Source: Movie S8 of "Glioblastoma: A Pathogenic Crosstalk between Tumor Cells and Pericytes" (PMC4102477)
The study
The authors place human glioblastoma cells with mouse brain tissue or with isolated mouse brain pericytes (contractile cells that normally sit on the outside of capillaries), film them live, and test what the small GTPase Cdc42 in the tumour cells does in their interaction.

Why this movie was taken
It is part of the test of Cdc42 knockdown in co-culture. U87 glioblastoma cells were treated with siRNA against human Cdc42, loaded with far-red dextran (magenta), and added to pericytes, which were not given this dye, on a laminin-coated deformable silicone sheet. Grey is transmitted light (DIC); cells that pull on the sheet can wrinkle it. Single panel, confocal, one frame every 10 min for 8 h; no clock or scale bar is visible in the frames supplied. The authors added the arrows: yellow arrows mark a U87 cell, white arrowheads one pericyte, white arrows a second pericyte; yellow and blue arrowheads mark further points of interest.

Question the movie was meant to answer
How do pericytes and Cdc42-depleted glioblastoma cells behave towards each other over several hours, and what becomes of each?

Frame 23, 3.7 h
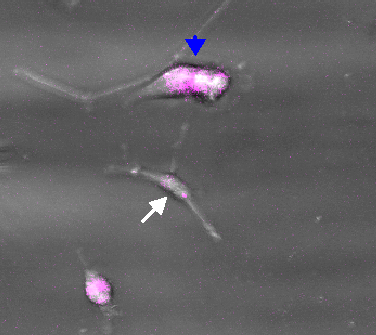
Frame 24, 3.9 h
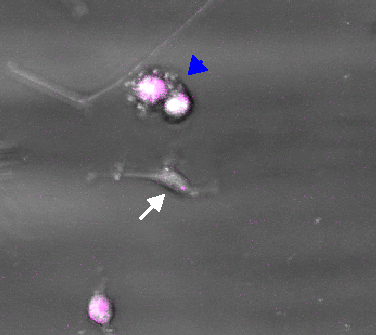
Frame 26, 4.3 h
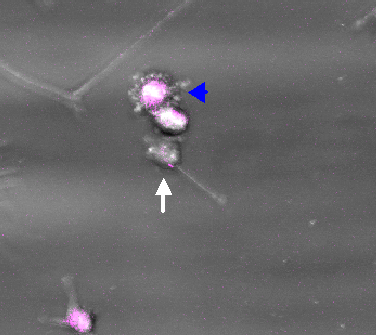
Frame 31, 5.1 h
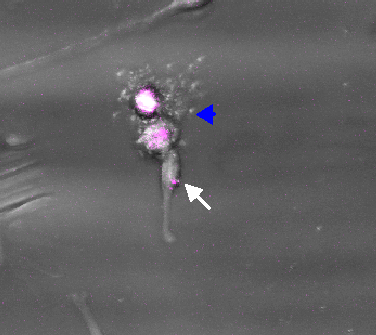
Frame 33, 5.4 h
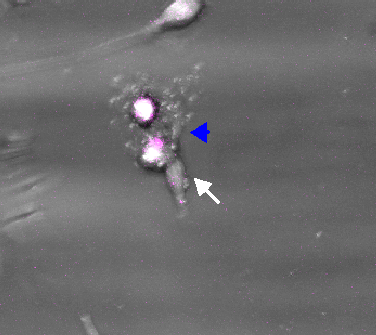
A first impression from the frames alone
The cell that dies may be the first pericyte, with tumour material surviving. Seen: at 3.7 h the end toward the long process is rich in dextran but less refractile, as the first pericyte had been, and the other end is more refractile, as the tumour mass had been. At 3.9 h the body nearer the long process still has the more dextran-rich look. It is the body that gains a ring of dextran-poor blebs, condenses and never respreads. The smoother, refractile partner respreads from about 6.0 h. Inference: position and texture both favour pericyte death and tumour survival, the reverse of a simple pericyte-eats-tumour reading. Against it, blebbing had been a feature of the tumour mass, and the later flat cell with scattered puncta resembles the first pericyte at the start. The pair could also have rotated between frames.

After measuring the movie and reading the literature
The labelled attacker, not its target, may die
In one filmed encounter presented as a pericyte destroying a tumour cell, the cell that blebs and shrinks to a ball is best traced to the cell the authors marked as the pericyte, while its partner, traced to the marked tumour material, flattens out again; no marker in the film proves which cell is which or that either died.

The tests that would settle this, a marker for each cell type and a death dye, are absent from the film. What follows concerns one encounter, 1 of 1.

The film is offered as a pericyte destroying a Cdc42-depleted glioblastoma cell. The question is which cell dies.

What is seen is sound. At 3.7 h two bodies share an outline: a dextran-rich, dimmer one toward the long process and a more refractile one to the right. Ten minutes later they are separate. The left body is ringed by dextran-poor blebs, shrinks by about 30 per cent over two hours and stays a bright sphere. The other loses its bright core after 5.8 h and becomes a flat cell with two processes.

Linking the bodies across the gap is the weak step. A substrate speck barely moved, so the bodies themselves jumped about one diameter. The nearest earlier body to the right one is in fact the left one, which speaks for a swap. Against a swap, the left body has the greater dextran fraction and lower refractility before and after, and the pair would have had to turn by about 150 degrees, when no step in frames 12-23 exceeded 31. Size does not help, and both features reverse later as the cells change. I put kept order at 0.8.

The paper makes the same assignment: Fig. 4I at 300 min places the pericyte arrowhead on the blebs beside the sphere and the tumour arrow on the lower body. Yet the legend says the tumour cell is destroyed and taken up. The panel ends before the lower body respreads.

This does not prove pericyte death. The labelled pericyte began with at least twice the dextran of the labelled tumour cell, the second pericyte with almost none. The authors infer an earlier meal; a dye-loaded tumour cell would look the same. The tumour cell also rounded before visible body contact and appeared as two bodies at 1.2 h, which fits division; one daughter could be the later sphere. Fusion and fission remains possible.

No other film repeats it (0 of 3). In the other knockdown film the marked pair merges at the last frames; without knockdown, the merger film shows no such separation.

I found no printed report of this outcome. What is left as new is the late fate of the two labelled bodies and its conflict with the text. Its firm value is narrow: this example does not by itself show tumour killing. Cause is untested.

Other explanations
1. Swap or unseen passage in the 10 min gap: the tumour cell dies and the pericyte respreads after eating it (near the paper's text). For: bodies jumped about one diameter, nearest-body linking is ambiguous, tumour mass blebbed earlier, late flat cell with puncta. Against: dextran and refractility order, rotation steps, the paper's own t300 labels. About 0.2.
2. The white-arrowhead cell is a dextran-loaded U87 cell, so one tumour cell dies and another survives. For: at least twice the U87 dye; other dextran-positive spread cells in the field look similar. Against: only the authors' label and their idea of an earlier meal. About 0.2.
3. The sphere is cargo or one tumour daughter inside the first cell, and the pericyte becomes the bleb field or joins the partner. For: the U87 cell rounded at frames 4-7 without visible body contact and was two bodies plus blebs at frame 8, which fits mitosis; by frames 13-16 one body remains outside and the pericyte shows a refractile round core. Against: no marker shows a cell inside a cell. About 0.2.
4. Fusion then fission, neither body keeping a parent identity. For: shared outline at 22-23; the paper reports fusion. Against: two cores stay distinct in frame 23. About 0.1.
5. Artefact (drift, splice, focus). Against: steady speck, no frame jump at 24. Under 0.05.

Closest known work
Nearest opened: PMC4102477 (source; opened in passages and figures). Same event; its t300 labels agree on identity, its text claims tumour destruction. Left as new: the later fate, with the body labelled tumour respreading and the body labelled pericyte staying a condensed sphere, and the conflict of this with the text.
PMC10177553 (opened, passages; review): repeats that Cdc42-inhibited tumour cells are phagocytosed by pericytes; no pericyte death in the passages read.
PMC8997287 (opened, passages): pericytes take up apoptotic glioblastoma cells, more so without chaperone-mediated autophagy; phagocyte fate not addressed in the passages read.
PMC5505699 (not opened, abstract opening only): Cdc42 depletion increases mitotic rounding and permits entosis in epithelial cells; a lead for rival 3.
Searches 25-27, 34-36 and 39 (titles and abstracts only) gave no report of a pericyte dying while a glioblastoma cell survives contact.

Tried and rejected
Whole-frame phase correlation for drift failed (errors 0.86-0.99); replaced by a tracked speck. Nearest-body linking across frames 23-24 is ambiguous, and for the right body points to the swap; reported, not used as proof. Body size does not separate the two (frames 18, 21). Dextran amount as a species marker rejected. Drift or splice rejected. S9 as a replicate rejected, since its marked pair never separates on film.

